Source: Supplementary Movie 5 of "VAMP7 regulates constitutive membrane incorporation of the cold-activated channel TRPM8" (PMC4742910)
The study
The authors use TIRF microscopy, together with functional and behavioural tests, to study how the cold-activated ion channel TRPM8 is handled near the plasma membrane of cultured cells and mouse sensory neurons.

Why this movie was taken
Most of the imaging was done in HEK293 cells; this movie is of the F11 cell line, which another group had used to study TRPM8. The cells co-express TRPM8-mCherry (red, the channel) and VAMP7-GFP (green, a vesicular SNARE protein); overlapping signal looks yellow. It is a single two-colour TIRF view, so only fluorescence close to the glass is seen (penetration depth 90 nm). The methods give time series at 500-ms intervals at 25 °C, with the 561-nm and 488-nm lasers fired one after the other, 150 ms apart, so a fast-moving object can appear slightly displaced between colours. Supplementary movies play at 5 frames per s. No clock is printed, and no drug treatment is stated in the caption. Scale bar 5 µm.

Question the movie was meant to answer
In F11 cells, how are the red and green signals distributed near the membrane, and how do they behave over time relative to each other?

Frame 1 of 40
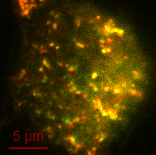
This F11 cell, a hybrid of mouse neuroblastoma and rat sensory neuron, keeps much of its tagged TRPM8 just beneath the plasma membrane in discrete carriers, most of which also hold VAMP7. TRPM8 passes cations when cooled, but only channels inserted in the surface can conduct inward current from outside, so delivery and retrieval help set a neuron's cold sensitivity. VAMP7 is a vesicular SNARE that, in other cells, pairs with plasma-membrane SNAREs to drive fusion of late endosomal, lysosome-related and other secretory vesicles. The movie asks whether channel and SNARE share the same carriers and travel together, here at rest and in a second cell line.

At this moment both proteins occupy scattered puncta, short rods and several larger, elongated clusters, probably crowded vesicles or tubular endosomes within about 100 nm of the glass. The overlap is extensive but incomplete: some spots are richer in TRPM8 and others in VAMP7, often side by side. These could be separate compartments, or one moving carrier caught twice 150 ms apart. A diffuse signal of both proteins on one side of the cell may be plasma-membrane protein or unresolved vesicles. One frame cannot show movement or fusion.

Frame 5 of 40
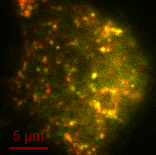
Over about 2 s the cell runs two populations of TRPM8 carriers: some stay anchored near the membrane while others are moved or reshaped. A compact body rich in both proteins, near the cell's centre, holds its place, as does the large cluster by the upper edge, whereas many smaller puncta shift or are replaced between half-second frames. Such speed suggests motor-driven transport, probably along microtubules, though movement in depth could also make carriers appear or vanish.

The cell may also be loosening its outer flank from the glass. The diffuse signal there falls by about a quarter, VAMP7 only slightly less than TRPM8, while a TRPM8-rich patch at the opposite margin stays steady, which bleaching alone would not do.

The lower large cluster thins and bends, and a faint TRPM8-rich strand now nearly links it to its neighbour, as tubular endosomes might do, though vesicles lined up in a row would look similar.

Near the cell's lower part, adjoining VAMP7-rich and TRPM8-rich spots gave way within one frame to a rod holding both, which favours moving shared carriers over separate compartments there. A lone TRPM8-rich spot at the end stays ambiguous. No carrier shows a clear flash and spread that would indicate fusion.

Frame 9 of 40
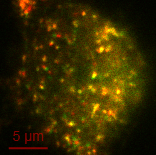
The cell is remodelling its larger TRPM8 compartments while both proteins remain together in them. The faint TRPM8 strand toward the lower clusters is lost within about 1 s, and those clusters become more discrete bodies. The leftmost then extends a tail roughly 1 µm long, led at first by TRPM8 and half a second later carrying VAMP7 too. Motors pulling a tubule from an endosome could do this, though a carrier leaving or arriving would look much the same.

The lone TRPM8-rich spot noted earlier is followed by a TRPM8 spot with a VAMP7 spot beside it. Similar pairs elsewhere are offset in different directions while most slow bodies overlap, so many probably are single moving carriers rather than separate compartments. Identity between frames remains uncertain.

The compact central body stays anchored, with only a slight late separation of the two signals. No fusion-like flash and spread is evident.

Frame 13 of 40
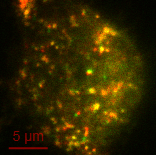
The cell retracts or cuts one tubule and sets another carrier in motion. The cluster that had grown a tail keeps it for about a second, then becomes a compact body with both proteins still together; the tail could have pulled back, severed or left the evanescent field. Its neighbour briefly stretches into a rod, then shortens, so these compartments reshape reversibly, as endosomes under motor pull might.

The compact central body now creeps about 0.5 µm and then sideways, so its anchoring was temporary, perhaps a tether released or a motor engaged.

Below it, a lone TRPM8 spot with VAMP7 behind is followed half a second later by a closer pair farther along the same line. This is the best evidence so far for one carrier holding both, moving at roughly 1–2 µm/s, a speed typical of microtubule motors; the gap would come from the staggered exposures. No fusion-like spread is clear.

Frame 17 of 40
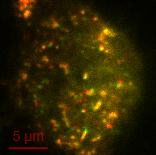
The cell moves these carriers in stop-and-go steps, and some now adopt a lasting tubular shape. The compact central body advances about 0.6 µm, then holds still for the next 1.5 s with both proteins overlapping. The small carrier below it rests for about a second, then moves on, its two signals separating as it restarts. Each time VAMP7 trails TRPM8 along the direction of travel and rejoins it at rest, strong support for one shared carrier. That lag fits exposure staggering if VAMP7 was imaged first. Such runs and pauses resemble microtubule motors alternating with tethering, although neither is labelled.

Lower in the cell, a rod of about 1.4 µm keeps both proteins while it bends and tilts. The nearby compact cluster also lengthens and stays long. A curved strand, over 2 µm, appears within half a second and persists; it could be an endosomal tubule or vesicles strung along one track. No fusion-like burst is evident.

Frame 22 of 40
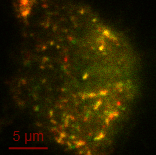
The cell keeps some carriers parked while redistributing channel and SNARE together into elongated compartments. The central body and the rod below it hold nearly still for 2.5 s with both proteins overlapping, so docking or tethering is a property of individual carriers. Between them, two separate bodies give way over the last second to a nearly continuous row about 3 µm long; this may be an endosomal tubule extending, or vesicles gathering on one track. The curved strand that had looked persistent fades and shortens into a small hook, so such structures last only seconds.

Near the lower edge, the tilted rod swings and gives way to a horizontal body, which stretches to over 2 µm with TRPM8 alone at its advancing end, then breaks up. Half a second later VAMP7 occupies that end too, which favours a shared membrane extending between the two exposures over unequal sorting. A TRPM8-rich streak runs to the side of the parked rod, where a spot holding both proteins is seen half a second later before it disappears; this carrier too was probably shared. Merging cannot be established.

The diffuse signal on the outer flank has now lost about 60% of its starting level in both proteins and its edge has drawn in by nearly 1 µm, probably as membrane there lifts or retracts. No fusion burst is evident.

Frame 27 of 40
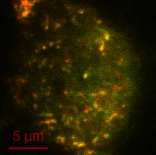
The cell now draws a parked carrier out into a thin tubule. The rod below the central body turns, its TRPM8 end leading, and within 1 s stretches into a strand about 2 µm long that still holds both proteins. The strand then hooks and shortens into a compact, branched-looking body. Continuous stretching from one parked object favours a deformable endosomal tubule here, probably pulled by motors, over vesicles that merely line up.

The row above behaves differently: it separates into discrete bodies within half a second, which makes vesicles sharing a track, or a tubule that broke, more likely there. The earlier hook was not simply collapsing, since it re-extends into an arch of about 3 µm before breaking into puncta.

Near the lower edge, a body splays into two arms and then gives way to separate pieces, suggestive of fission. Meanwhile the central body stays parked. Channel and SNARE thus mostly share these reshaping membranes, with no clear fusion burst.

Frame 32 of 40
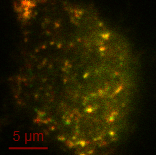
The cell now gathers extended membranes back into compact bodies while drawing another carrier outward. The branched body below the centre keeps a TRPM8-rich head and a thin tail for about a second, appears as two adjoining spots, then becomes one bright body, TRPM8-rich at first and holding both proteins half a second later. Tubule retraction, merging or closer approach to the membrane could explain this; without spread or loss, it is not evidence of fusion with the plasma membrane. The rod nearer the cell margin likewise hooks, then condenses.

Above them, a strand lengthens to roughly 2 µm toward the margin, TRPM8 leading and VAMP7 trailing, then shortens with the two overlapping, as expected for one carrier moving between staggered exposures.

Near the lower margin, an offset pair creeps about 0.7 µm, its two signals swapping sides before overlapping as it parks, which also favours one shared carrier. The central body stays parked throughout.

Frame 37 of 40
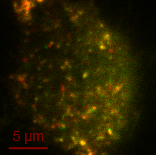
The cell sends two parked carriers on rapid inward runs, with TRPM8 leading and VAMP7 trailing in both. The condensed body below the centre leaves, and a carrier that best matches it parks about 2.5 µm away within 1 s, its signals overlapping again; small puncta left behind make partial fission possible. This weakens fusion as an explanation for its earlier brightening.

The marginal body probably makes the second run, averaging nearly 3 µm/s with a faster step of about 3.5 µm/s, plausible for microtubule motors. It stops with both proteins together, then elongates and tilts until it almost meets a small neighbour. In flight the signals are about 1.4 µm apart, too far for 150 ms at that speed, yet VAMP7 lies only about 0.4 µm from where TRPM8 was half a second before. A longer effective lag, or a burst after the VAMP7 exposure, would explain this without separate compartments.

Near the lower margin, a bright shared body parks briefly, then gives way within half a second to a dim streak. Both signals fall at the spot without rising around it, so reshaping or departure is likelier than fusion. The diffuse signal of both proteins along this lower flank grows while the outer flank stays dim, as if the cell were pressing more membrane against the glass here. The central body stays anchored, only pivoting.

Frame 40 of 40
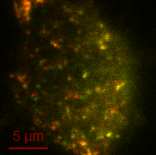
The cell keeps hauling channel and SNARE as shared cargo to the end. Near the centre, a seemingly lone TRPM8 rod is followed half a second later by a TRPM8 streak about 1.8 µm farther on, with VAMP7 trailing it. This suggests that apparently VAMP7-poor spots can be carriers caught in transit.

The long tilted rod below centre breaks into several puncta within about 1 s, suggesting tubule fission or vesicles dispersing from one track. A TRPM8-led pair then lies farther inward, probably a fragment running at nearly 3 µm/s, though its identity is uncertain. Nearer the lower edge, a newly visible, offset pair overlaps as it settles.

The central body remains parked, while the one near the flank compacts, then splays. Overall, the movie supports shared, mobile, deformable TRPM8–VAMP7 carriers in F11 cells. Without a clear fusion burst or perturbation of VAMP7, it does not establish that VAMP7 inserts the channel into the surface.

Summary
This F11 cell stores TRPM8 just beneath its plasma membrane in carriers that mostly also hold VAMP7, and microtubule motors probably move them. In other cells VAMP7 vesicles are linked to kinesin-1 through Varp (PMC9244844). At 0 s both proteins occupy puncta, rods and large clusters, over diffuse signal that may be surface protein or unresolved vesicles. By 4 s the clusters are breaking into discrete bodies, one extending a tail. A compact central body creeps between about 4 and 8 s, then stays parked to the end at 19.5 s, while others alternate rests with runs of roughly 1–3.5 µm/s. Between about 8 and 15.5 s, rods, strands and arches form, bend, break and condense within seconds, as tubular endosomes might, although vesicles sharing a track explain some. From about 16 to 19.5 s, parked carriers leave on inward runs and a long rod breaks up. Meanwhile the cell's contact with the glass probably shifts: diffuse signal of both proteins drops by about 70% on the outer flank, mostly in the first 11 s, yet rises along the lower flank after about 13 s. Carrier traffic could maintain a reserve of channels for the surface, but this movie shows neither insertion nor retrieval.

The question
The movie answers the question for distribution and joint movement, but not for function. About 79% of TRPM8 spots have VAMP7 within 0.4 µm in the same frame, against 11% by chance. That equals the 79% found between two tagged copies of TRPM8 in the authors' HEK293 movie, and far exceeds TRPM4 with TRPM8 (28%, 19% by chance), so incomplete overlap need not mean separate compartments. Slow or parked bodies overlap best (frames 9, 22, 32 and 40), while fast carriers split into TRPM8-led pairs that rejoin on stopping (frames 10–17 and 33–37). For moving structures, VAMP7 in each frame matches TRPM8 of the frame before about as well as TRPM8 of its own frame, and hardly matches TRPM8 of the next. VAMP7 was therefore probably imaged first, with an effective lag nearer half the frame interval than 150 ms. With the next VAMP7 image included, 90% of TRPM8 spots have a partner; a VAMP7-free minority cannot be excluded. No fusion burst is evident, and without perturbing VAMP7, its role in delivery is untested. This is one cell, overexpressing both proteins.

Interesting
The central body parks for over 11 s while neighbours run, so residence may be set carrier by carrier through tethering. Earlier tracking in HEK-293T and F11 cells found TRPM8 particles lingering for 2–8 s in confined domains (PMC2952625), so this stay is unusually long. I am confident of the pause, not its cause. Tracking it with labelled microtubules, actin and ER contact sites, then disrupting each, would test this.

Some carriers stretch into strands about 2 µm long and condense again, most convincingly around 11–13 s. TRPM8 may pass through tubular sorting endosomes; I am moderately sure. At low expression, others saw small TRPM8 particles that did not aggregate and rarely split or fused (PMC2952625), so overexpression may enlarge these compartments. Faster super-resolution imaging with Rab and retromer markers, plus nocodazole, could separate tubules from aligned vesicles.

The large upper cluster dwindles from an elongated mass about 2.5 µm long at 0 s to a few compact bodies by 19.5 s. Its region dims about as much as the diffuse signal around it, while the outer edge draws in by about 1 µm. Retreat of the flank from the evanescent field therefore probably explains much of the loss, and dispersal of a local store is not required. Bleaching may add to it but cannot explain the lower flank's gain or the steady TRPM8-rich patch at the opposite margin. Interleaved TIRF and widefield imaging with a membrane dye would test this, and a pH-sensitive tag on an extracellular loop of TRPM8 would reveal any insertion.

